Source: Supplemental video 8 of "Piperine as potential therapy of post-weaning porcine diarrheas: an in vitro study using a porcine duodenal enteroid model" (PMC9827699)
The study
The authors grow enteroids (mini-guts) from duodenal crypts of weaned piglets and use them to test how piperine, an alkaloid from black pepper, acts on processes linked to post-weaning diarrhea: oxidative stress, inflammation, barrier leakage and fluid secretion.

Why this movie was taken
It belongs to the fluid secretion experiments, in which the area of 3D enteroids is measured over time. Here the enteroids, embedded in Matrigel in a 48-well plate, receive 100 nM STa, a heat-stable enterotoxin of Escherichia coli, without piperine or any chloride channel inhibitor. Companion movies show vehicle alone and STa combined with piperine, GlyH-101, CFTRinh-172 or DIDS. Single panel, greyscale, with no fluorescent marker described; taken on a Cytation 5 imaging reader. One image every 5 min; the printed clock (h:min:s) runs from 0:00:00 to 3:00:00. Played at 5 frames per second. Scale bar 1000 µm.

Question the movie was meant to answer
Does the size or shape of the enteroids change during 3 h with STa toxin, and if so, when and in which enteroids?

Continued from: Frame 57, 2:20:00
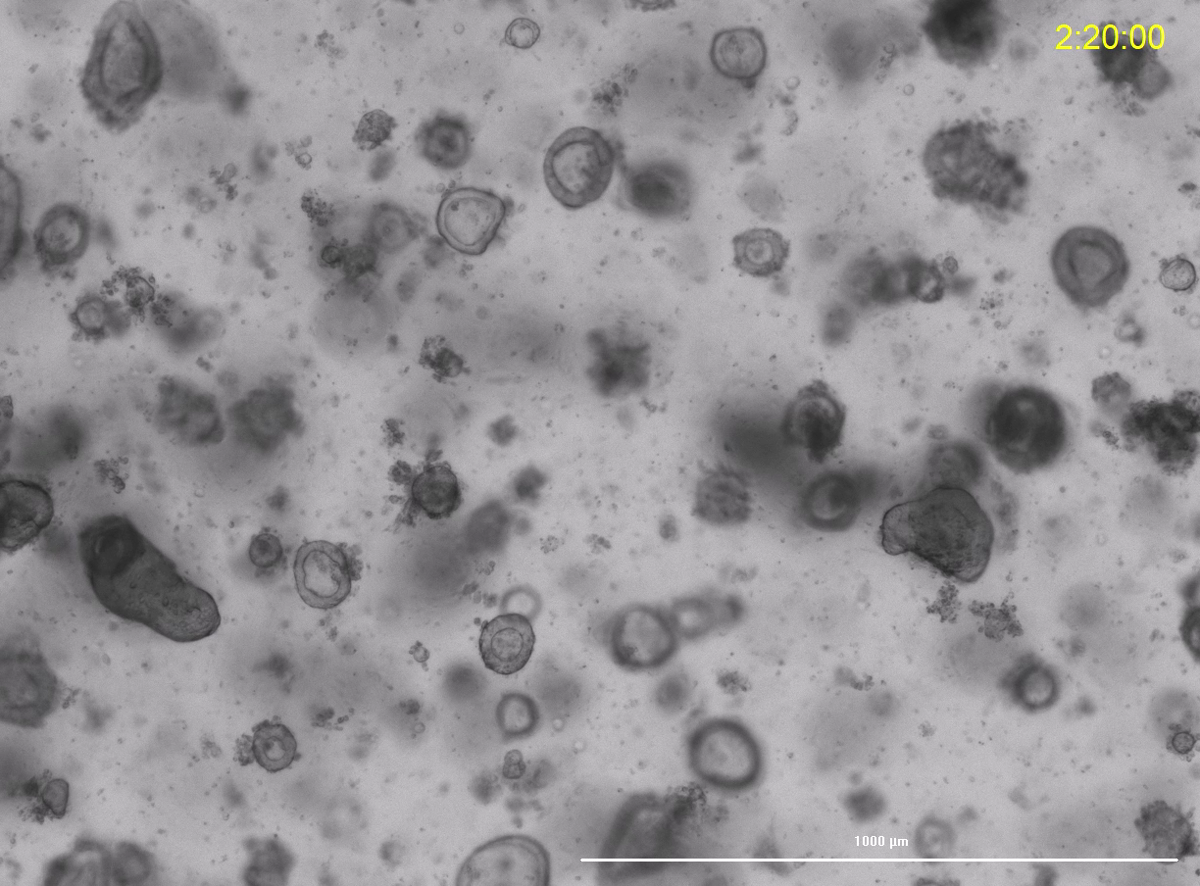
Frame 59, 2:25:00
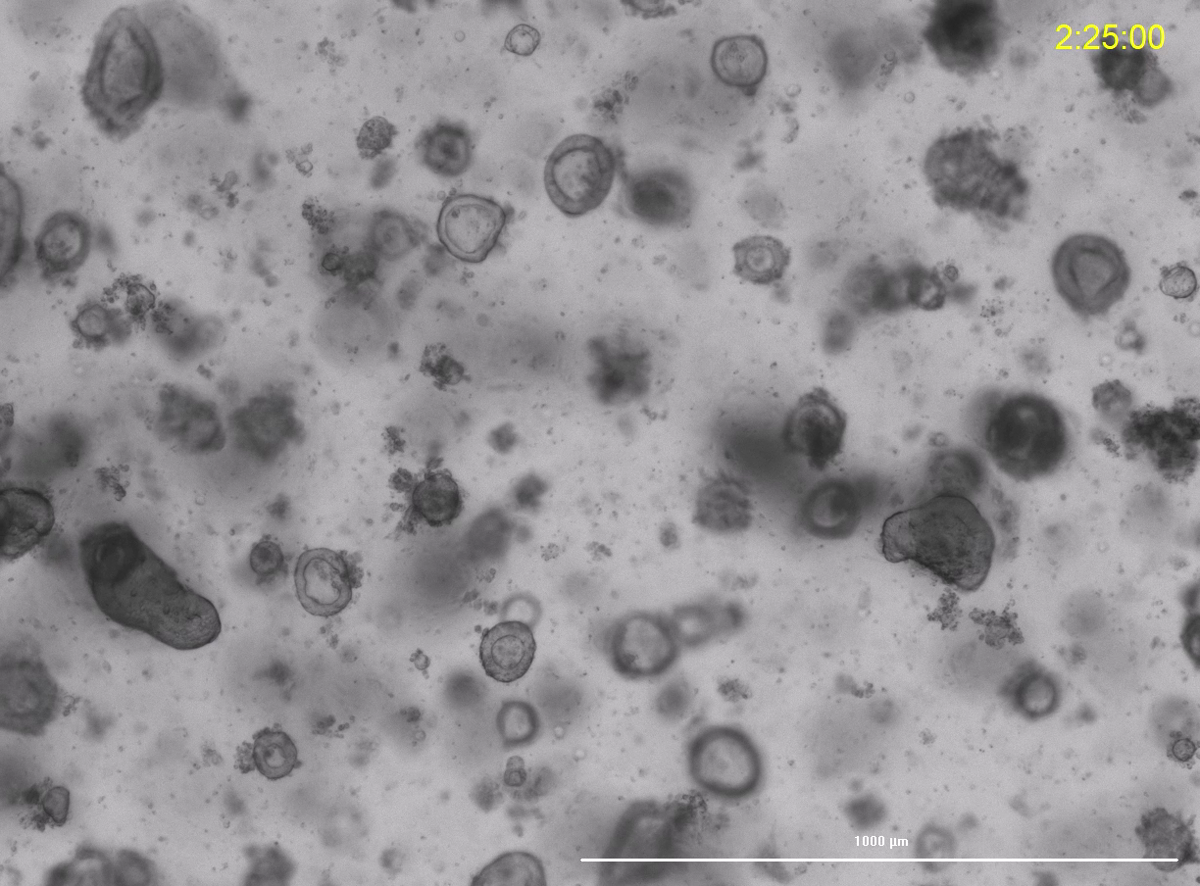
The enteroids neither widen nor shrink visibly between 140 and 145 minutes; any change is a micrometre or less, as expected from the slowed filling. The angular cyst stays near 115 µm and the granular round cyst near 100 µm, both holding the fluid they have gained, so their epithelia remain sealed enough to keep it. The two-lobed enteroid keeps its size and the notch at its small lobe. Everything, dead clumps included, shifts together by about 12 µm, so that movement is not epithelial.

The large thick-walled enteroid shows how a different epithelium handles fluid. It keeps an outer diameter of about 132 µm around a roughly triangular lumen whose long side is about 75 µm. An open cavity inside a wall that has widened little suggests that fluid was accommodated mostly by unfolding or shortening tall cells, though blur in the thick wall makes the cell height uncertain. Its corners persist, so luminal pressure there is probably low.

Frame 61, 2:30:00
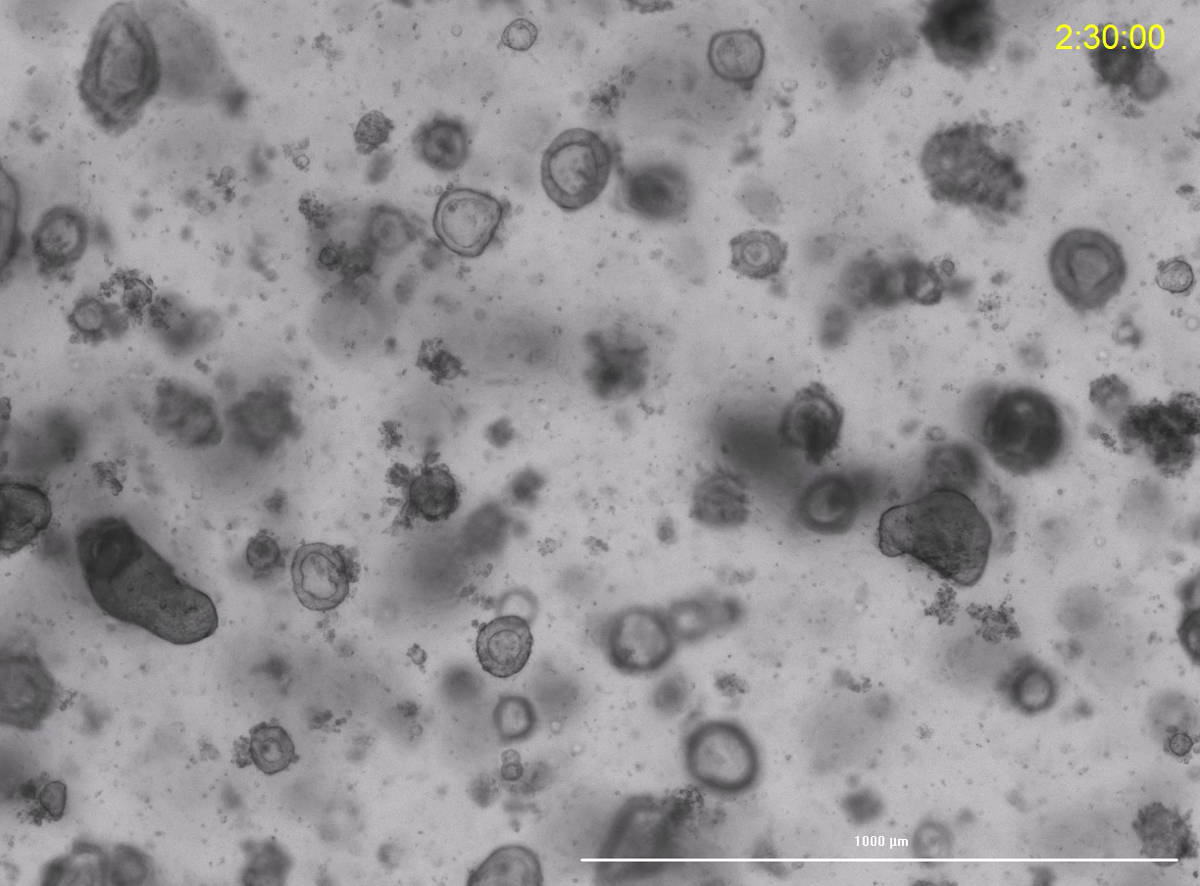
The enteroids hold their enlarged size between 145 and 150 minutes. The angular cyst is near 116 µm and the round clear cyst near 96 µm, while the granular round cyst edges up to about 101 µm around its growing inner ring. The large thick-walled enteroid keeps its diameter, wall and triangular lumen. The dense two-lobed one keeps the notch at its paler small lobe. Everything, dead clumps included, shifts together by about 10 µm, as with earlier stage repositioning.

The angular cyst has gained nearly half again its starting projected area, and its epithelium is down to roughly 15 µm. A wall that has thinned this far has less spare cell height to give, so further filling would have to stretch the cells sideways against the Matrigel. That could slow expansion even if chloride secretion continued; falling cGMP or greater leakage would look the same from outside.

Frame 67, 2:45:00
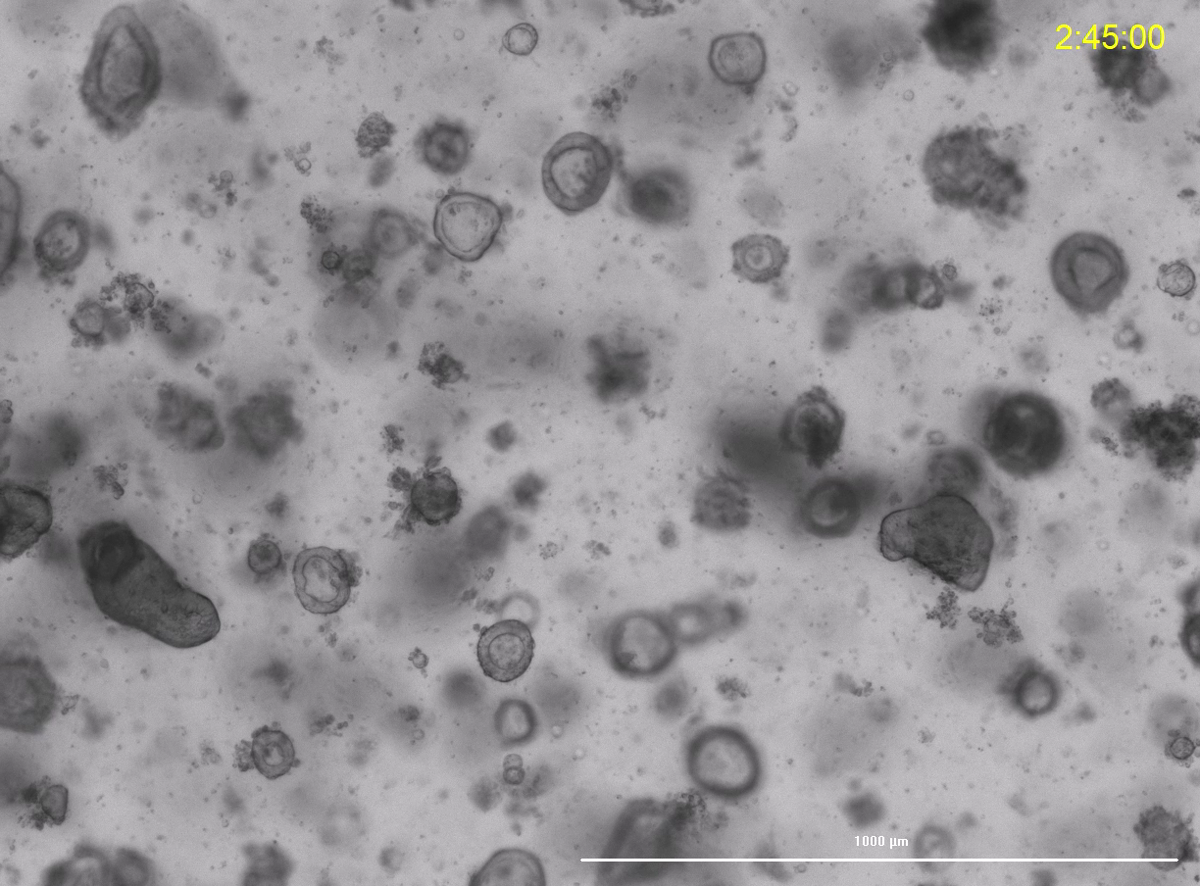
The early responders are now close to a plateau between 150 and 165 minutes, while some late ones still gain. The angular cyst stays at 116–117 µm and the tall oval near 127 µm. The round clear cyst widens from about 96 to 98 µm, the granular round cyst to about 102 µm, and the small isolated cyst to 58–59 µm around a clear lumen. The large thick-walled enteroid keeps its triangular lumen near 133 µm, and the dense two-lobed one keeps its paler small lobe. Living enteroids and dead clumps shift together by about 7 µm without changing their spacing.

A plateau does not mean that transport has stopped. Chloride may still be secreted while reabsorption and leakage through stretched junctions return as much fluid. Alternatively, cGMP may have fallen through receptor desensitization or phosphodiesterase activity. The continued growth of late starters in the same well argues against exhaustion of the toxin, but not against fading within each enteroid.

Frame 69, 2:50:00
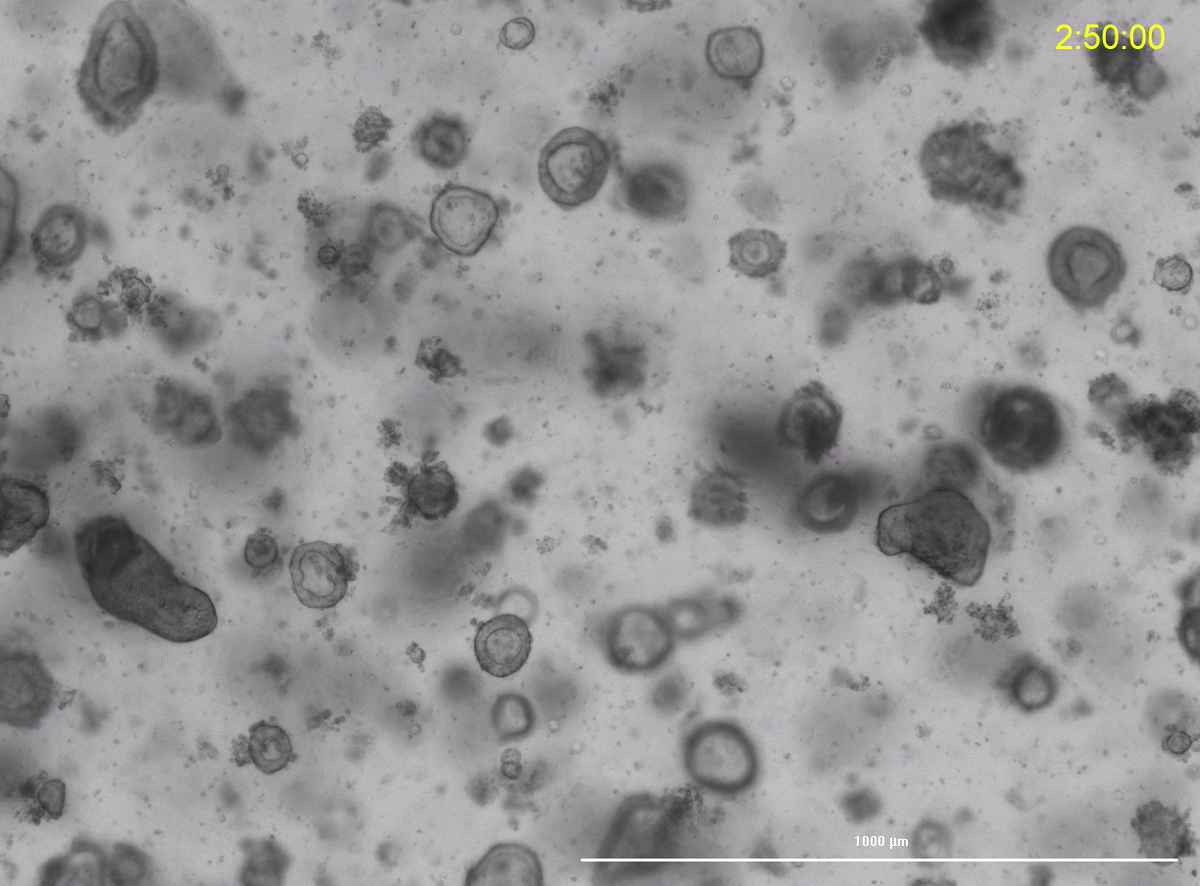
The enteroids keep their enlarged lumens between 165 and 170 minutes, with no change greater than about a micrometre. The angular cyst stays near 117 µm, the granular round cyst near 102 µm and the deeper oval near 123 µm, so fluid gain and loss are close to balanced over this step. The large thick-walled enteroid stays about 133 µm wide around a triangular lumen about 75 µm on its long side. The dense two-lobed one remains about 190 µm across with its small lobe unchanged. Living enteroids and dead clumps shift together by about 10 µm, which again fits stage repositioning.

The thick-walled enteroid's angular cavity suggests low luminal pressure, whereas the angular cyst has a smooth, thinned wall around a wide lumen. Steady outlines do not show that these epithelia are tightly sealed: a leaky pouch could lose secreted fluid through its junctions as fast as it is delivered, and look the same.

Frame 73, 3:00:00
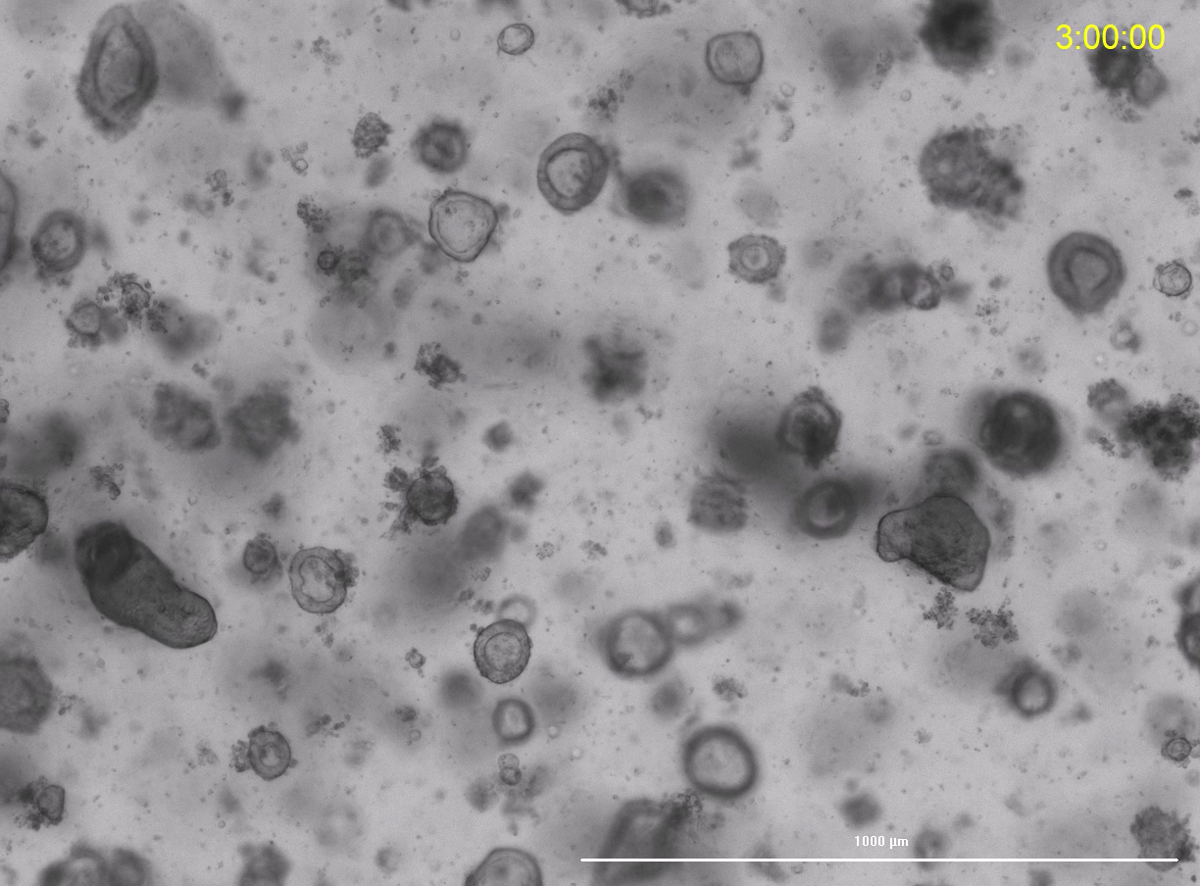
The enteroids end three hours of STa exposure with a clear but uneven gain of fluid. The slightly angular cyst is 116–117 µm wide against 96 µm at the start, nearly half again its projected area. The round clear cyst has gained about a third in area, the tall oval and granular round cysts about a fifth, and two deep enteroids have become open rings. The large thick-walled enteroid has widened only from about 124 to 133 µm around an open, triangular lumen. The dense two-lobed enteroid has gained about a tenth in area and the elongated one less, with its notch largely smoothed. The thick ragged-coated enteroid and dead clumps have hardly changed.

Over the last ten minutes little moves apart from a shared 10 µm stage shift. In the companion vehicle well, sharp-edged enteroids widened by no more than about 3 µm in three hours. That supports STa as the cause of secretion here, although it compares one field with another and does not identify the channel.

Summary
Each enteroid is a closed duodenal epithelium around a lumen. Chloride secreted apically draws sodium and water inward, inflating it; in intestine, STa promotes this through guanylyl cyclase C, cGMP and CFTR (PMC3153297).

For about 15 minutes the enteroids hold their size, and several lumens are nearly closed. From about 20–25 minutes apical surfaces part and lumens open, before the outer walls move. Widening follows: the slightly angular cyst goes from 96 µm to 99 µm at 0:35, 103 at 0:50, 108 at 1:15, 115 at 2:20 and 116–117 from about 2:30, while its epithelium thins from roughly 25 to 15 µm. The tall oval enteroid grows from 115 to about 126 µm, mostly by 1:15. A round clear cyst starts near 0:45 and a granular round cyst after 1:05. Two deeper enteroids become open rings. The elongated lobed enteroid loses most of its notch. The large thick-walled enteroid opens an angular lumen but widens only from about 124 to 133 µm. Dead clumps keep their size, and no enteroid visibly bursts.

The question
Yes. Many enteroids change size and shape, gradually and unequally. Lumens open from 20–25 minutes, outer walls move from 30–50 minutes, and early responders level off between about 1:15 and 2:30 while late ones still grow. By 3:00 projected area is up nearly half in the angular cyst, about a third in the round clear cyst, about a fifth in the tall oval and granular cysts, and a tenth or less in the dense lobed enteroids. A few thick or ragged ones hardly change. In the companion vehicle movie, enteroids measured the same way widen by 3 µm or less and open no lumens, so STa is the likely cause. It remains a comparison of single fields, and deep enteroids are harder to measure.

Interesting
1. Enteroids in one well start up to an hour apart. Toxin may leak to the luminal receptor at different times, or guanylyl cyclase C and CFTR levels may differ. The stagger is fairly certain; its cause is a guess. With forskolin, which bypasses the receptor, lumens in the companion movie open within 10–15 minutes, which supports a delay upstream of the channel. Microinjecting STa into single lumens, then staining the same enteroids for both proteins, would test this.

2. The wall thins as the lumen grows, so projected area misses the first fluid. A similar thinning is reported in swelling porcine enteroids (PMC8235647). Measuring lumen volume in membrane-labelled z-stacks should show secretion earlier than outlines do, especially in the thick-walled enteroid.

3. Enteroids in the companion movie with STa plus CFTRinh-172 still open lumens and swell, judged by eye. The inhibitor may block incompletely, or another route may carry anions: in duodenum, the guanylyl cyclase C agonist linaclotide drives bicarbonate secretion without CFTR function, with the exchanger DRA involved (PMC11383163). CFTR-knockout porcine enteroids, with and without a DRA inhibitor, could separate these.

